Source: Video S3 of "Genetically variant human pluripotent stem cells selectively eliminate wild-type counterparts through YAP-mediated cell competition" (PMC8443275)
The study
The authors grow normal diploid (wild-type) human pluripotent stem cells together with sublines that have acquired chromosome changes in culture, and test whether and how the two kinds of cell affect each other's growth and survival.

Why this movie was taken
It is the control for a cell-confrontation assay, here with wild-type cells on both sides and no variant cells. The two populations were seeded in separate chambers of a silicone culture insert; the insert was removed one day later, leaving a 500 µm gap, and the cells were filmed live. One population is unlabelled wild-type (grey image, left); the other is wild-type-RFP (right), which constitutively expresses the nuclear label H2B-RFP (red). The line is most likely H7. Single panel after an opening title card. The printed clock appears to be in hours and reaches 76:00:00; its zero point is not stated. The methods give frame intervals of 4 h or 1 h depending on the microscope; which applies here is not stated. No scale bar is visible in the frames supplied.

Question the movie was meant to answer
How do the two cell fronts behave as the populations grow and after they meet, and what happens to the position of the boundary between them over time?

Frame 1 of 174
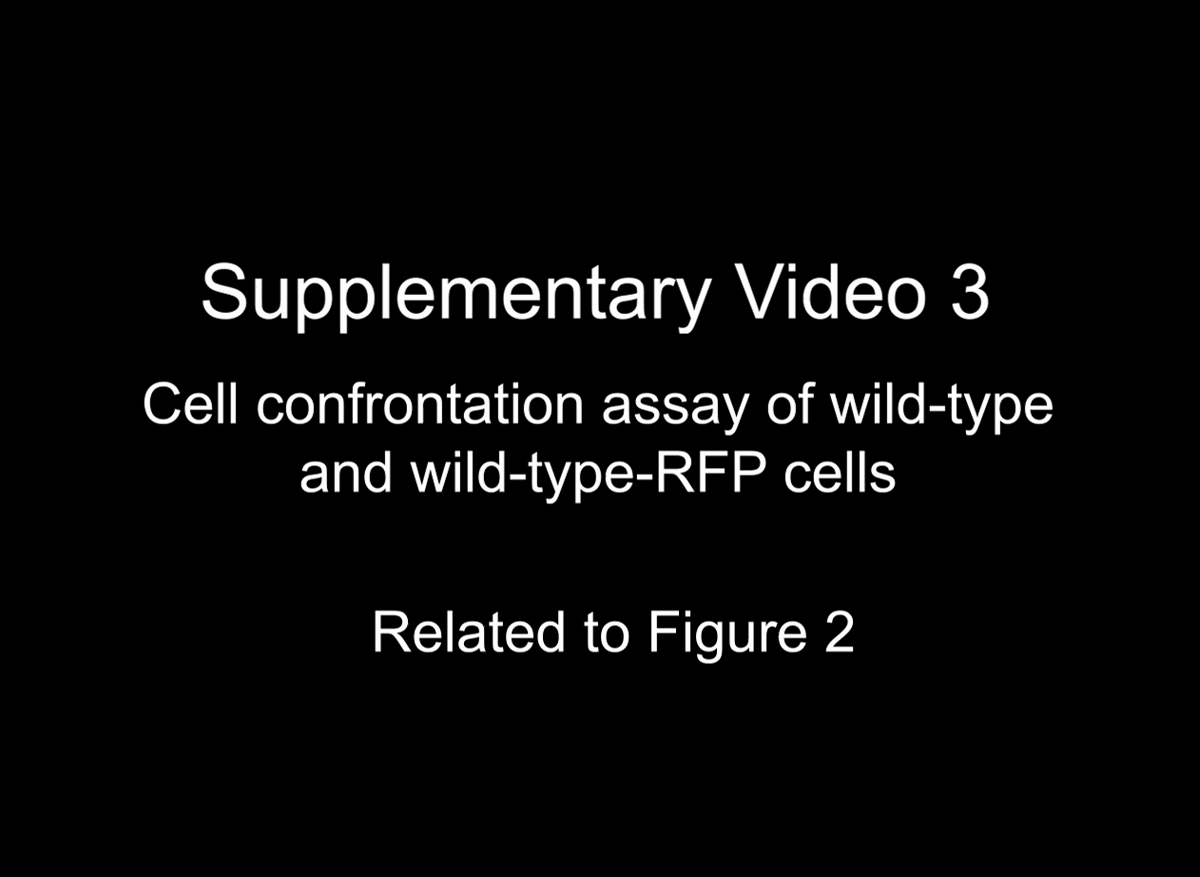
Human pluripotent stem cells grow as cohesive epithelial sheets: E-cadherin junctions bind neighbours together, integrins anchor them to the matrix, and actomyosin sets how tightly they pack. In tracked human iPSC colonies, cells divide about every 15 h, and edge cells move more than interior cells without dividing more often (PMC10878516). A sheet with free space beside it therefore probably spreads by edge cells extending lamellipodia while division adds cells throughout the layer. As a sheet becomes confluent, its cells crowd into smaller, taller shapes, and some die or are extruded.

Here two diploid populations of the same kind face each other across a 500 µm gap. Wild-type-RFP cells carry H2B-RFP in their chromatin, so the label marks nuclei and, through inheritance, lineage; its brightness says nothing about cell fitness. The unlabelled wild-type cells are identified by lacking it.

The experiment asks what two equal fronts do on contact. In a canine kidney epithelium, equal sheets meet at the midline and their boundary then fluctuates with little net drift, while a denser or wider sheet pushes a genetically identical neighbour back (PMC9276766). A steady shift here would thus suggest unequal density, unequal growth or an effect of the label, and would complicate comparison with variant cells.

The opening frame is only a title card naming this pairing, so the cells' starting density, health and front positions cannot yet be judged.

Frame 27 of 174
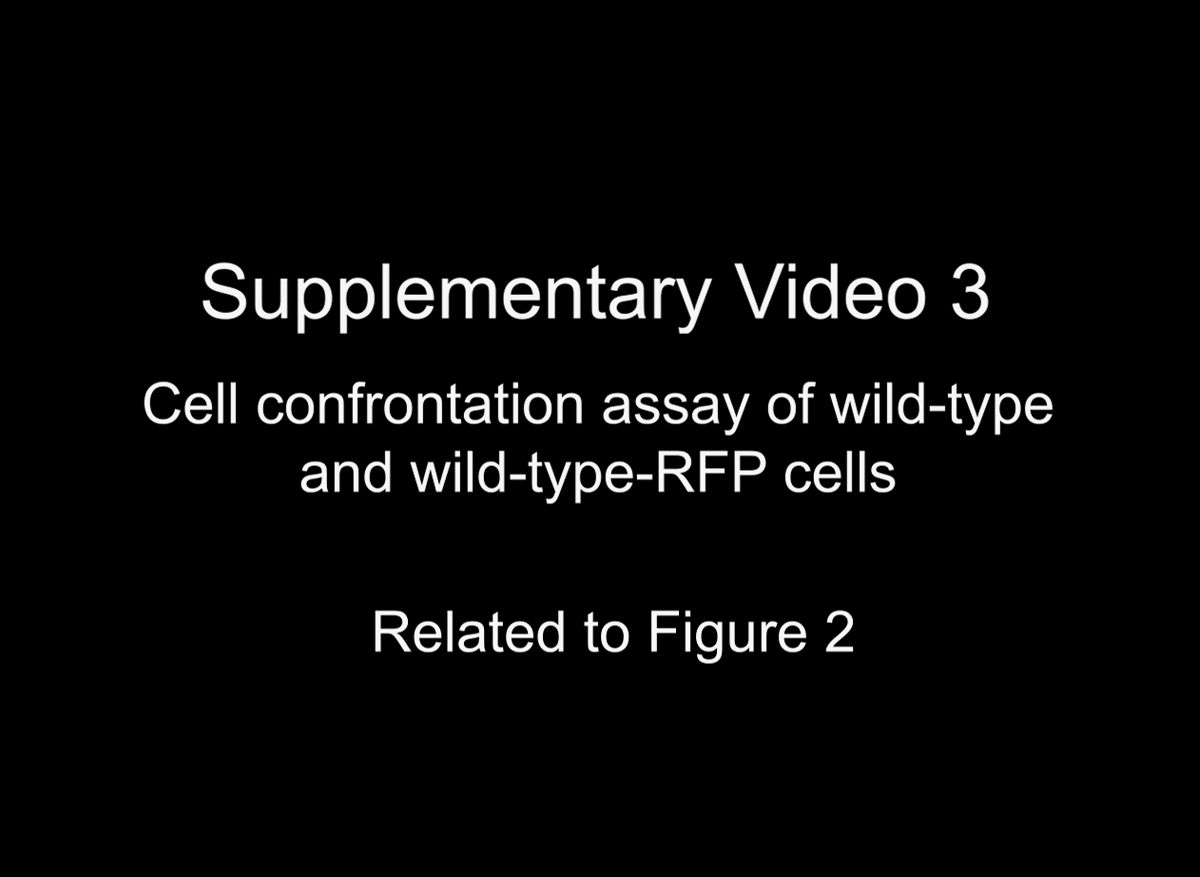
Neither cell population is in view yet: the title card is still showing, so this interval says nothing about how the wild-type and wild-type-RFP fronts spread, divide or survive. Because no cells have been filmed, these frames also represent no elapsed culture time, and the biological starting point has to be taken from the first cell image and its printed clock. Front positions, the density on each side and how much of the 500 µm gap remains open are all still unknown, and they matter because an unequal start alone could place the later meeting line off-centre without either population having an advantage.

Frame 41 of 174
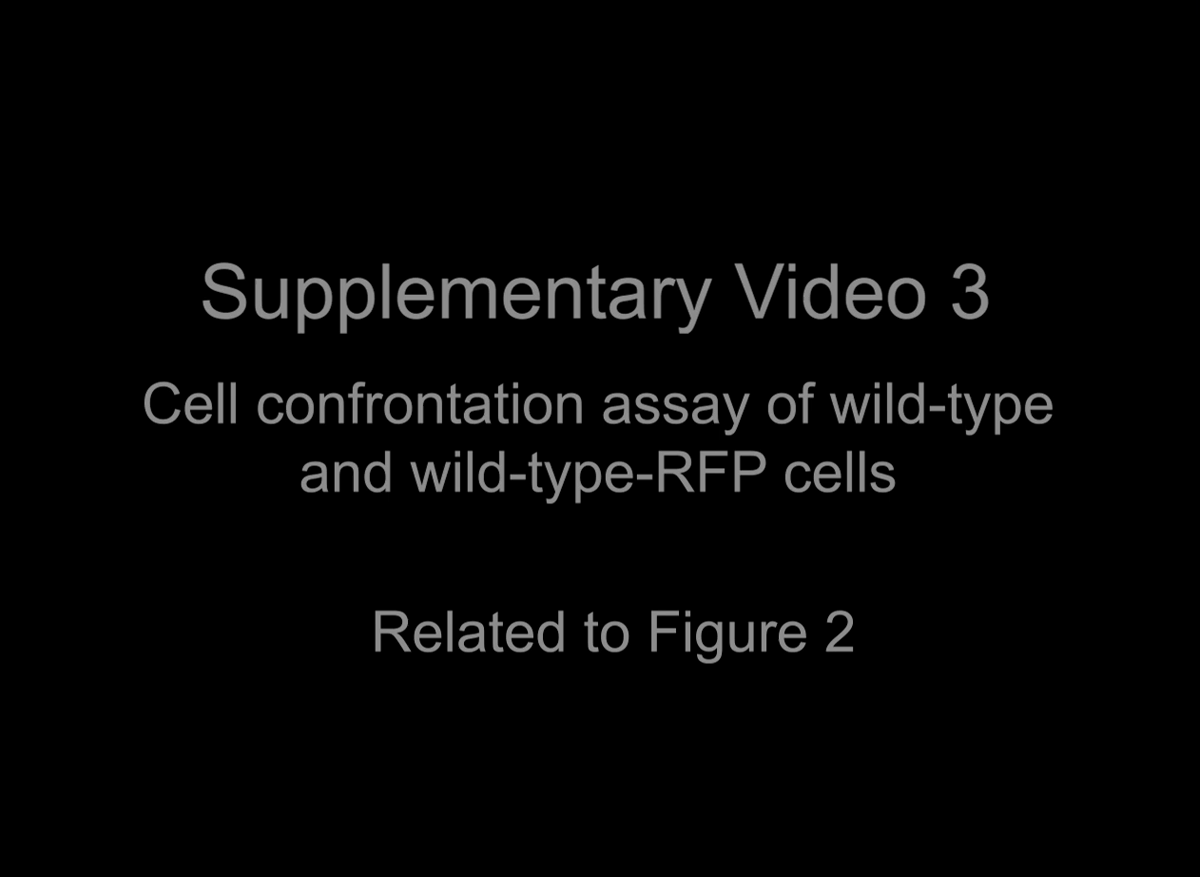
Neither the wild-type nor the wild-type-RFP population has appeared yet; the title card is only fading out, so the dimming is an edit between title and recording and carries no information about H2B-RFP or cell state. No front has advanced and no culture time has passed.

When the cells do appear, the first image will catch them already changed by the assay: they had about a day to attach and form junctions behind the insert walls, and lifting the insert turned the cells along each wall into free-edge cells. In other epithelia, such a release alone is enough to make edge cells spread into the space, even without wounding. How far that has gone on each side by the first printed time is the baseline against which any later boundary movement should be judged.

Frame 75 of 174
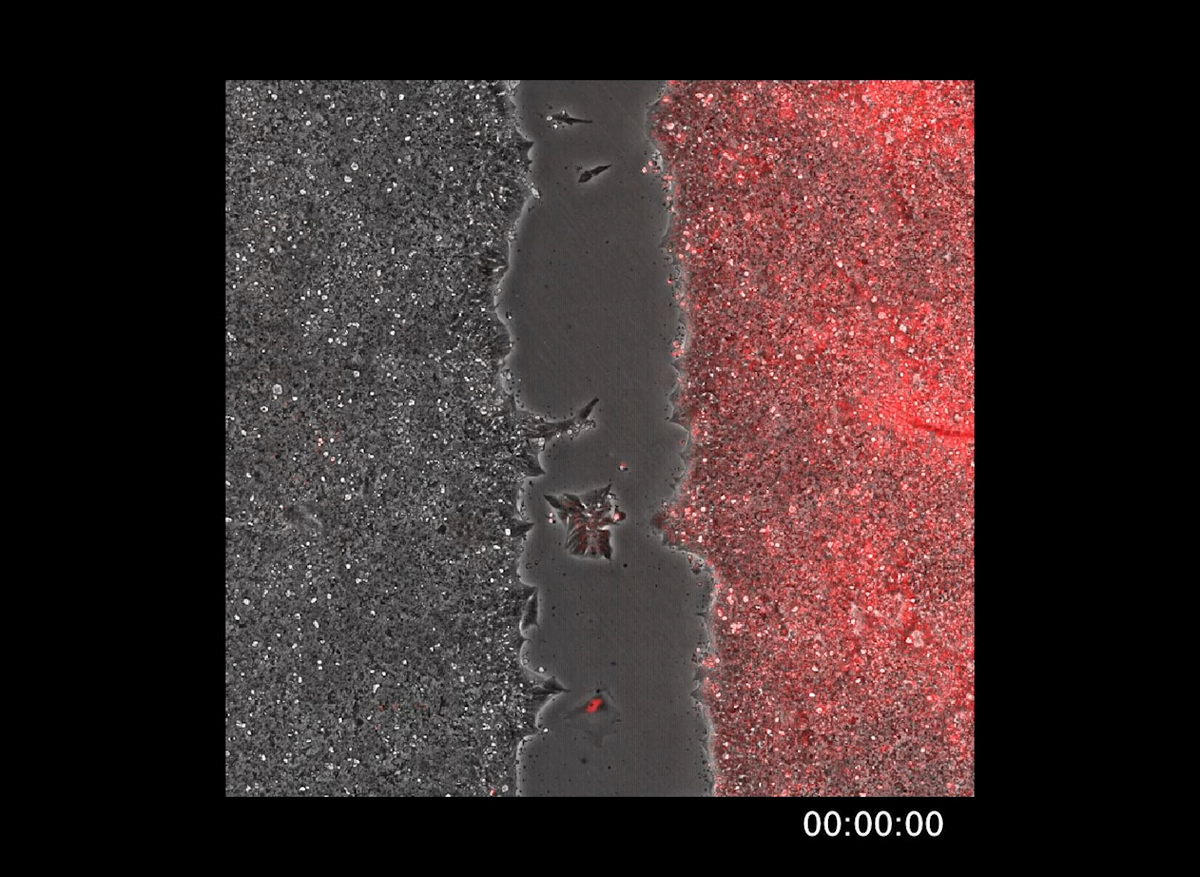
Both populations enter the recording as confluent sheets facing a cell-free strip, so each front starts with a crowded interior behind it and bare matrix ahead. The gap is open along its whole length. The edges are already scalloped rather than straight, and on the wild-type side flattened cells project from the packed margin, probably with lamellipodia pulling on fresh matrix since the insert was lifted. The wild-type-RFP edge looks smoother, but one image cannot show that it is slower.

Many rounded, phase-bright cells dot both sheets; these could be mitotic cells or dying cells shed from the layer. H2B-RFP is patchy and strongest away from the front, probably reflecting crowding, overlapping nuclei or uneven illumination.

A few cells and a small cluster, some carrying H2B-RFP, sit isolated in the gap. They probably leaked or detached during setup, and could join either front and blur the meeting line locally.

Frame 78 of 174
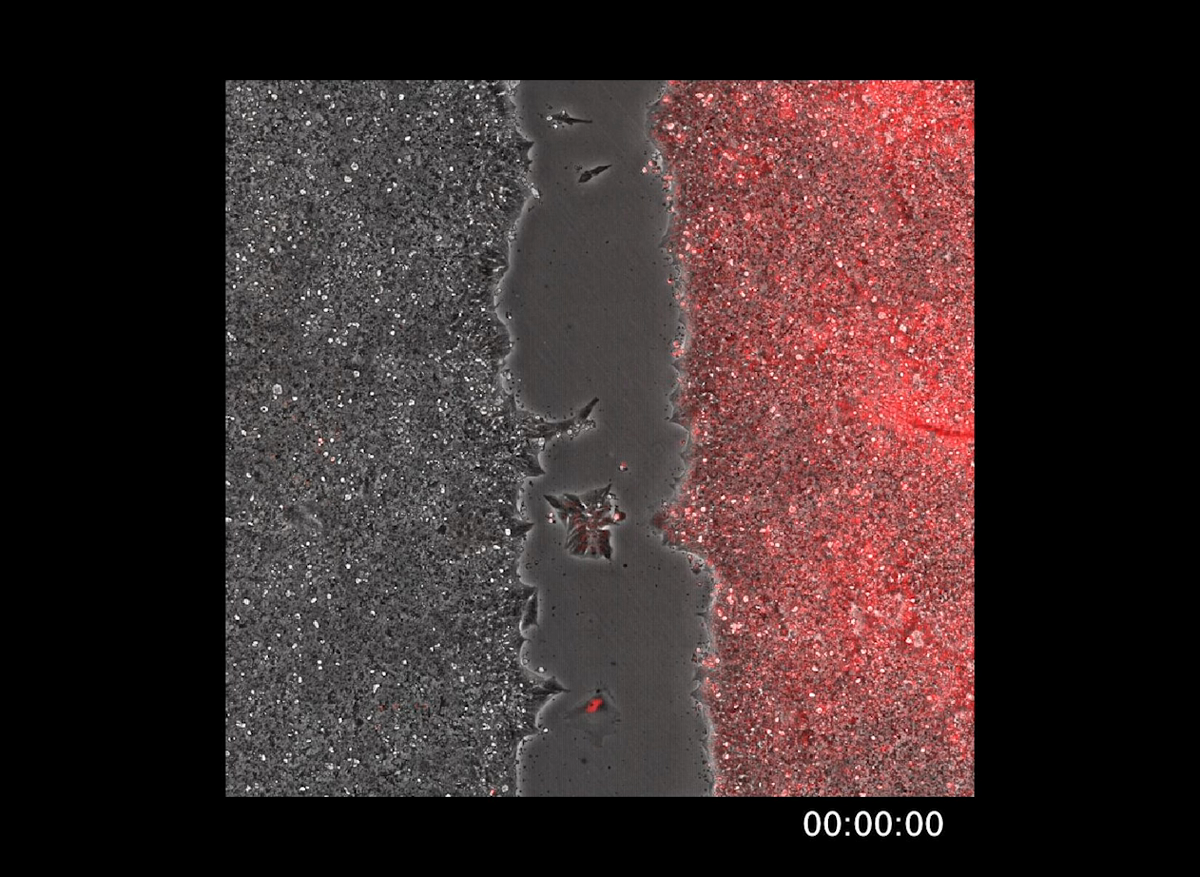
Neither sheet has moved, divided or lost cells here, because the clock still reads 00:00:00 and the same cells sit in the same places: this is one time point held on screen, not evidence that the fronts pause before spreading.

It does fix the baseline. The gap is uneven from the start, since the wild-type-RFP sheet bulges toward the isolated cluster and then steps back, leaving more bare matrix beyond the step. The earlier description of that edge as smoother therefore holds only for its fine outline. Equal fronts could meet first at the bulge, where the cluster may act as a bridge, and later where the gap is wide, so a crooked first meeting line would not by itself show a competitive advantage. A few H2B-RFP spots also lie within the unlabelled sheet, probably stray cells or debris, so isolated labelled spots there later need not mean invasion across the boundary.

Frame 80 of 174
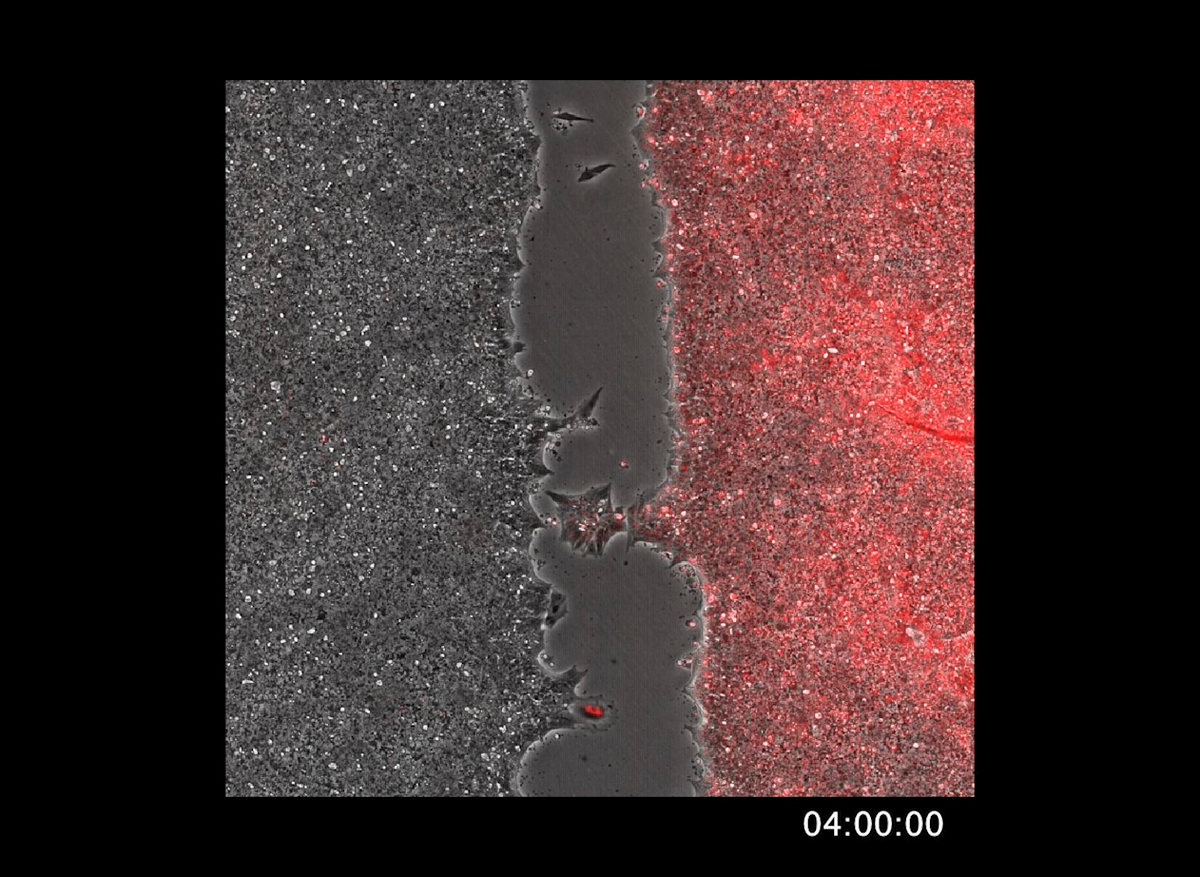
Both fronts are now spreading into the gap, and the bare matrix shrinks by about a fifth in these 4 h. Away from the protrusions, each front advances by a similar amount, a little under a tenth of the gap's starting width, while the spindle-shaped cells isolated in the gap barely move, so this is not stage drift. The flattened, protruding edge cells favour crawling, but the advance alone does not separate crawling from growth: it enlarges each visible sheet by only about 4%, and cells dividing every 15 h or so, as human iPSCs do elsewhere (PMC10878516), could add more than that in 4 h. If these cells divide at such a rate, the interior must be crowding or shedding cells even while the gap is open.

The bulging wild-type-RFP front has reached the central cluster, and the unlabelled front appears to meet its other side, making a near-continuous bridge. This supports the prediction that the cluster would bring the fronts together there first, for geometric reasons rather than competitive ones. Lower down, an unlabelled protrusion reaches a lone H2B-RFP cell. The smooth, concave edges between protrusions suggest contractile actomyosin spanning between adhesions. The sheets have yet to meet directly along a broad front.

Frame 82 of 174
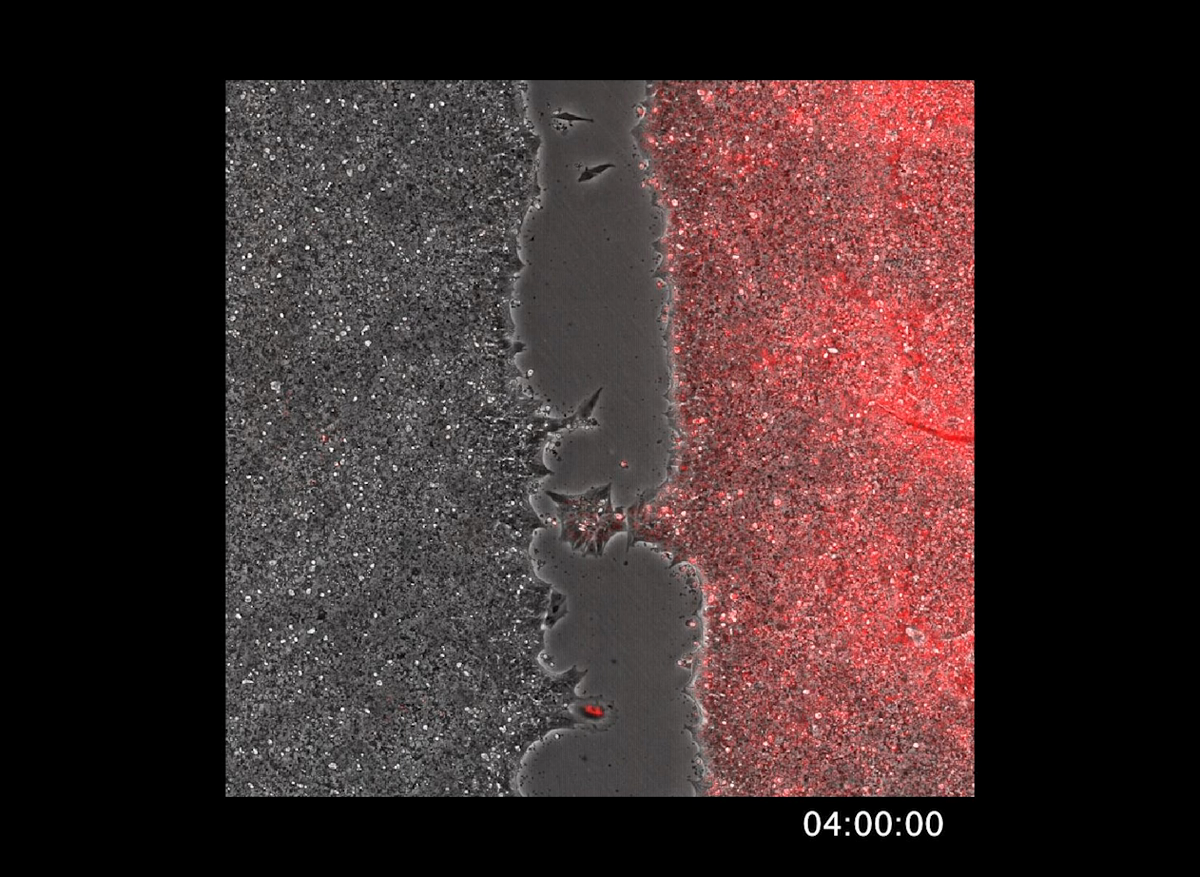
Neither sheet moved, divided or lost cells over this interval: the clock still reads 04:00:00, and every protrusion, isolated cell and rounded body keeps its place, so this is the same time point held on screen. The bridge through the central cluster and the open matrix above and below it therefore stand as already described.

The hold and the earlier jump from 0 to 4 h suggest images about 4 h apart, which limits what the cells can reveal. Mitotic rounding in human pluripotent stem cells usually lasts around an hour or less, so most divisions would fall between images. A phase-bright cell that disappears by the next time point could have divided and re-flattened, or died and floated off. Front advance and boundary position should remain readable, but the balance of division and death behind each front probably will not be.

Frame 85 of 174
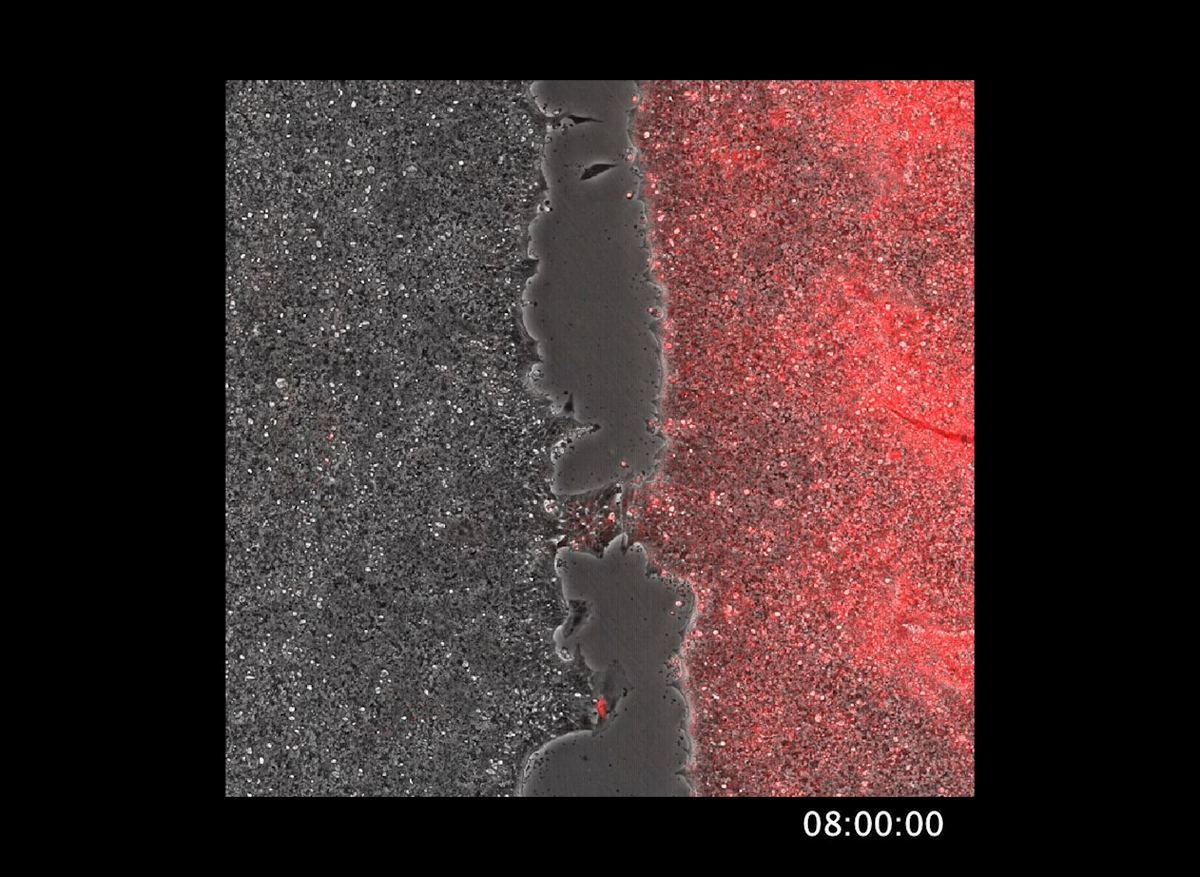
Both wild-type sheets keep spreading at broadly similar but uneven rates, and the sheets now absorb the stray cells between them. The central cluster has lost its star-shaped outline and filled in as a continuous cell bridge, joined broadly to the unlabelled front. A narrow phase-bright seam still marks its side facing the wild-type-RFP sheet, so contact there need not mean mature E-cadherin junctions. The bridge's smooth upper edge suggests tension, while its lower edge stays lobed and protrusive.

The lone H2B-RFP cell now lies at the tip of the unlabelled protrusion, its nucleus turned and a thin lamella spread ahead. It touches the opposite front because it was stranded in the gap from the start, not because it invaded. The unlabelled front has also reached one upper spindle cell; the other stays isolated. The head of the deep bay at the bottom barely advances, so local adhesion and edge shape probably set speed as much as lineage does.

